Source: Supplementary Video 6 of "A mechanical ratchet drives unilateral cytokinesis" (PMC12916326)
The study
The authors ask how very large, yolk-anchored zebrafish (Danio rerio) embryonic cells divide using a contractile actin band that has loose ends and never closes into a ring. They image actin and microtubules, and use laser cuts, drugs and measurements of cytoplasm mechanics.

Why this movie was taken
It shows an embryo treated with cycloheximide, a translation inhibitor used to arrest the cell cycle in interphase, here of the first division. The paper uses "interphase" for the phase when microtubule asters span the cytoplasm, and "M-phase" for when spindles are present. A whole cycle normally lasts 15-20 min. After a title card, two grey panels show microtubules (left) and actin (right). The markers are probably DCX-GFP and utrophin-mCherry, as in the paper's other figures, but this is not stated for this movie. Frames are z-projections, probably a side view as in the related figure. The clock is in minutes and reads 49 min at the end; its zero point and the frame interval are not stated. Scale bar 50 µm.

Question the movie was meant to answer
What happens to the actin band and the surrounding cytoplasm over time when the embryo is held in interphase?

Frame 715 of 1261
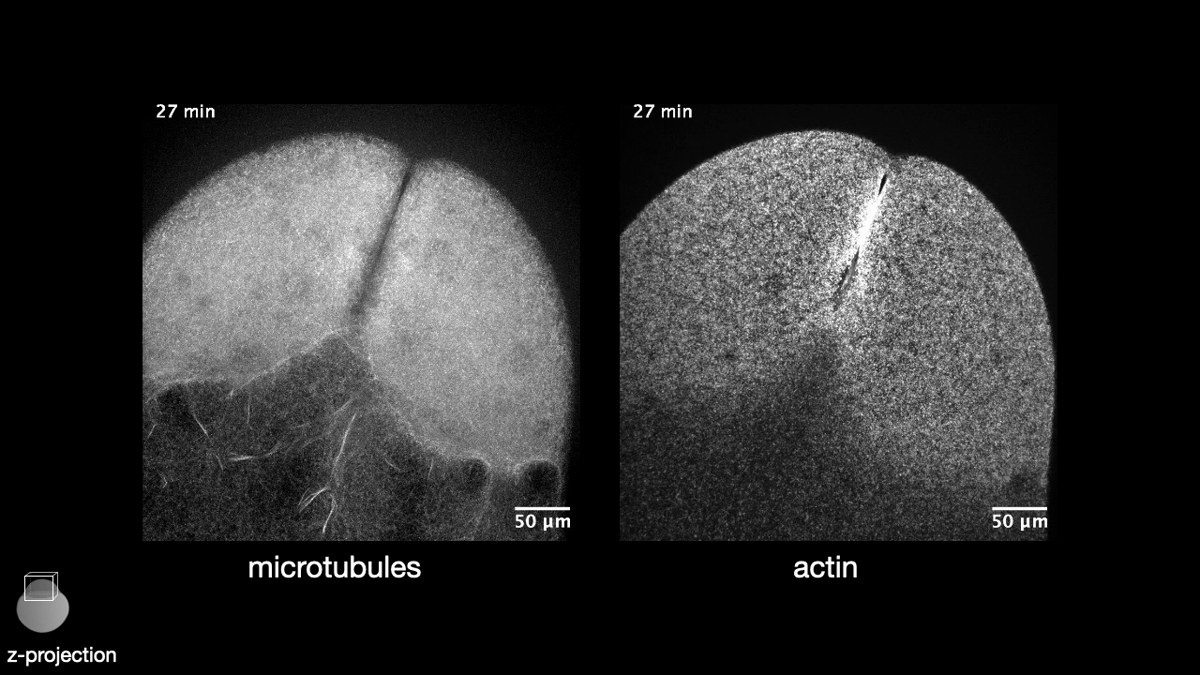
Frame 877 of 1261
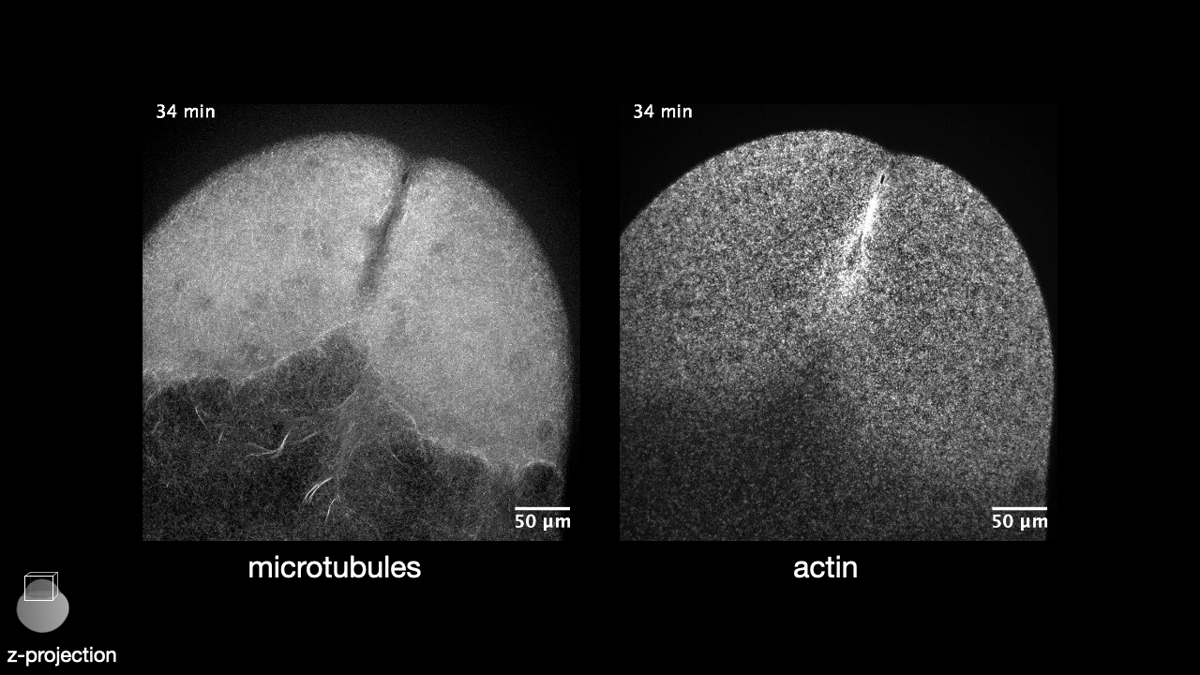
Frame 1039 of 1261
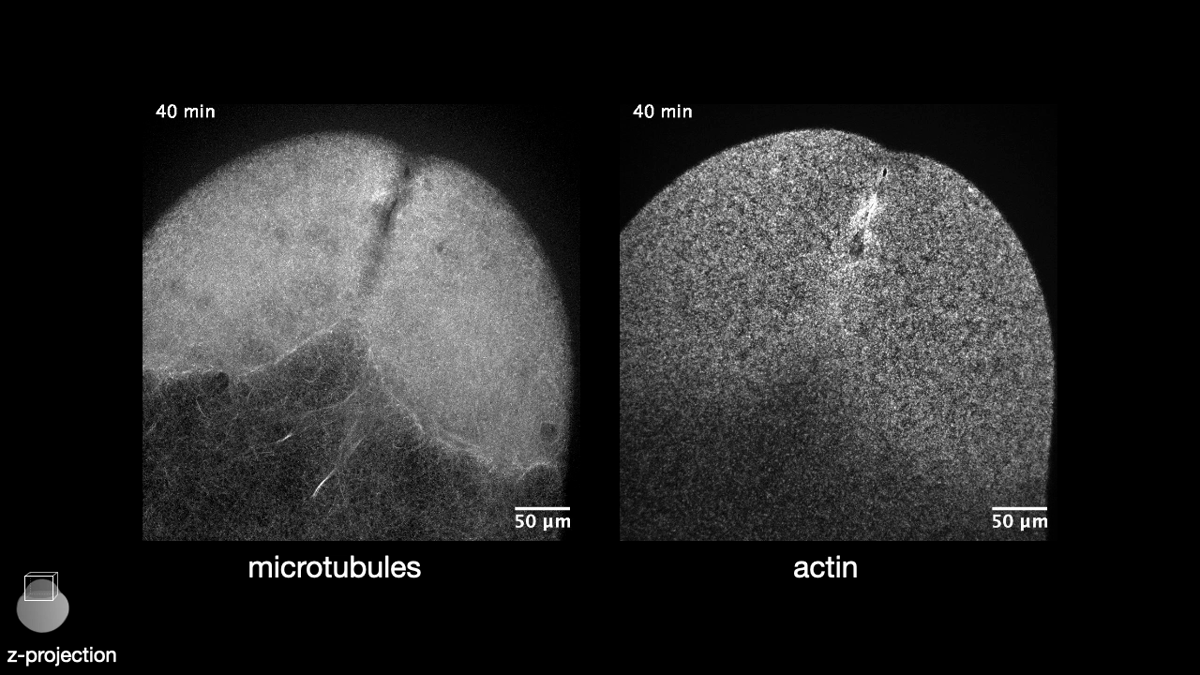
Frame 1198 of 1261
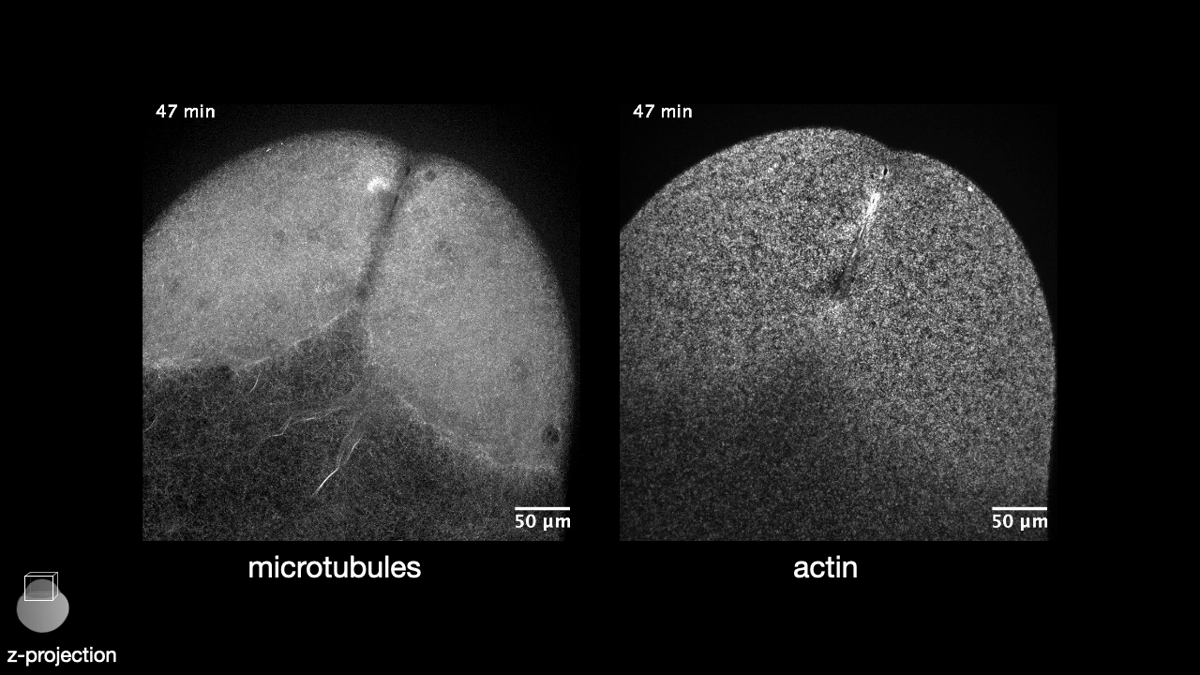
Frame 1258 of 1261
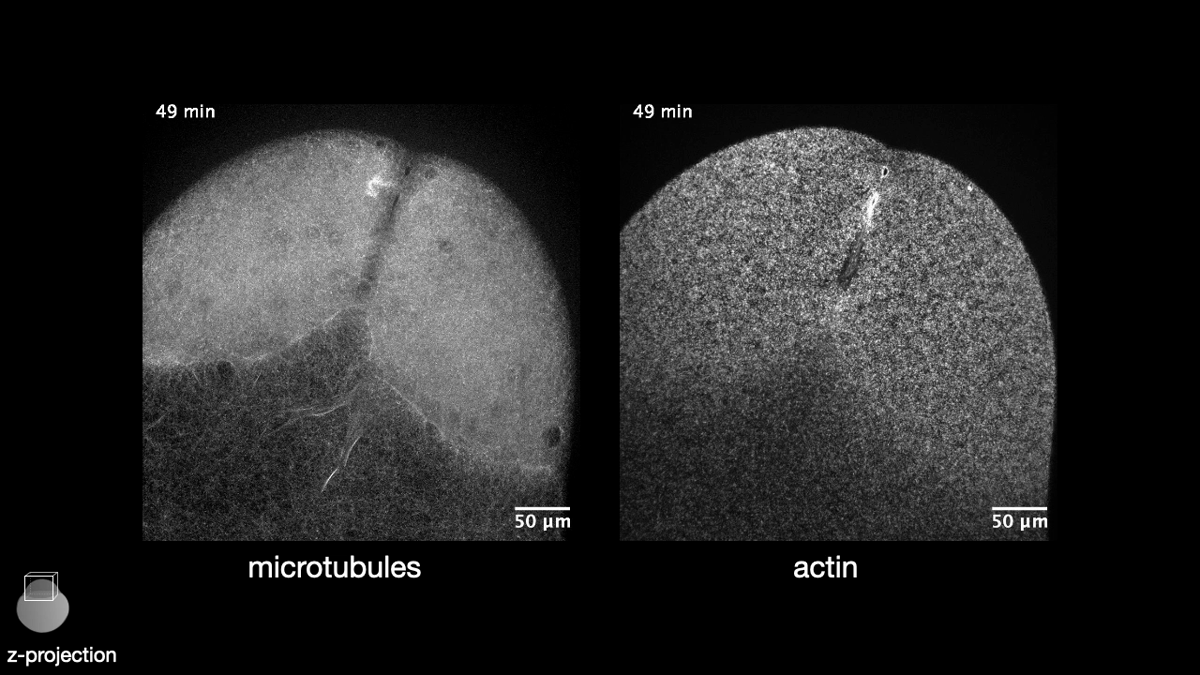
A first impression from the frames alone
Boundary between the halves is lost from below and then re-forms during a continuous interphase arrest. Seen: from about 28 to 41 min microtubules fill the lower seam, so the two networks join above the yolk peak. From about 42 min the seam lengthens again almost to the peak, with no spindle or new mitosis in view. Known: microtubule-poor zones between asters mark furrow sites, and asters in other arrested zebrafish embryos can invade each other. Inference: the boundary can be rebuilt without M-phase, either because a residual membrane or cortex still separates the halves or because an aster-aster exclusion mechanism recovers. Plain progressive regression would not predict the return. A change in the projected depth remains possible.

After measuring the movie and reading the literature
Cell boundary seems to vanish, then return
In one zebrafish embryo held between divisions, the deepest part of the dark line between the two halves fades for about ten minutes and darkens again as a dark round body moves up through it, so the return is more likely a passing body or a depth effect than a rebuilt boundary.

The test that would settle this, single z-planes of this embryo, cannot be run. The evidence is one event in one embryo, and 0 of 1 usable other movie repeats it.

The first reader saw something real. The dark, microtubule-poor line between the halves fades just above the yolk peak and later darkens. Plain cytoplasm gives contrast up to about 0.15; the deepest 20-25 um falls from 0.48 at frame 697 to about zero at 988, then reaches 0.34-0.40 at 1099. Outline, sharpness and tile positions do not jump.

The inference that the boundary was rebuilt is not supported. The return starts at the yolk end (frame 1063) and reaches shallower depths by 1081-1087; it does not extend down from the surviving seam. A compact round body sharpens there and moves up. Once it has passed, the deepest place is below control again: 0.31-0.36 at frame 1123, 0.08-0.09 at 1249. The same region becomes as dark as yolk in actin, which a zone lacking only microtubules would not do.

Several measurements go against my reading. Faint darkening comes before the sharp body. The seam a little higher, at depth 120-132 px, remains dark to the end. Actin darkens 1.5-2.5 min after microtubules. The body rises at 2.05 um/min, against 0.36-0.73 for tissue beside it, so it is not simply carried along. Its identity and driving force are untested.

The source paper gives the strongest comparison, in one other embryo. In Supplementary Fig. 3c,d, at 36 min, microtubules bridge the gap at 42 um depth while at 92 um the seam is continuous and ends in an oval dark body. A projection can therefore show joined networks while a seam persists deeper. Fig. 3a pictures the bridge. The text does not discuss it, Fig. 2e plots only retraction speed, and Supplementary Fig. 6 concerns ingression. In Video 8 the seam weakens near the yolk but never disappears.

Loss of aster boundaries in arrested zebrafish embryos is published (PMC12979205); I found no return in the passages read. I put about 65% on a depth effect plus a dark yolk-globule-like body, 18% on a reopened cleft and 9% on recovered aster exclusion. What is new is only an uncommented time course in one embryo, so interest is low.

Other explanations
(a) Membrane-bounded cleft or fluid pocket reopening along a residual furrow, about 18%. For: dark in both channels; an actin-dark slit joins it to the upper furrow by frames 1147-1198; it moves faster than its surroundings. Against: no membrane marker; outside medium reads 0.01-0.04 of cytoplasm while the body reads 0.52 in microtubules and 0.35 in actin, though projection or blur could raise this.
(b) Aster-aster exclusion recovers after invasion, about 9%. For: the place is the old aster border, faint darkening comes first, the seam at 120-132 px stays dark. Against: actin is lost too, return begins at the yolk end, deepest part is lost again, and published arrested embryos show invasion and loss.
(c) Escape from arrest or new mitosis, about 3%: no spindle or loss of bulk microtubules in view.
(d) Whole-image tilt, drift, focus or display change, about 5%: not seen. A slow local move in depth is not excluded and belongs to the favoured reading.

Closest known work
PMC12916326 (source; passages read, figures viewed): nearest. Same treatment, bridged plane and continuous plane at one time, dark body at the seam end. Differs: one other embryo, three times, no loss-and-return course.
PMC12979205 (opened, passages read): aster invasion and disappearing boundaries in interphase-arrested zebrafish embryos and frog extract. Same: loss of a boundary in arrest. Differs: no return in the passages read; zebrafish example in the figure also has cytochalasin B.
PMC13640693 and PMC9237387: search abstracts only, not opened; leads only.
Left as new: only the uncommented timing in 1 embryo, a deep seam segment fading for about 10 min and darkening again as a dark body moves up.

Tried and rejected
Whole-frame drift, focus or brightness change: rejected. Noise: rejected. My earlier claim that the body is carried up by contracting tissue: withdrawn, it moves about three to five times faster than tissue beside it. Dark actin spot on the left (x 316-337, y 286-298) as source: not shown, it persists beside the new body. First Video 8 measurement failed because it gave negative contrast on a visible seam; redone with seam tracking, which reads the visible seam at 0.3-0.4; its first two segments still miss the seam and are ignored.

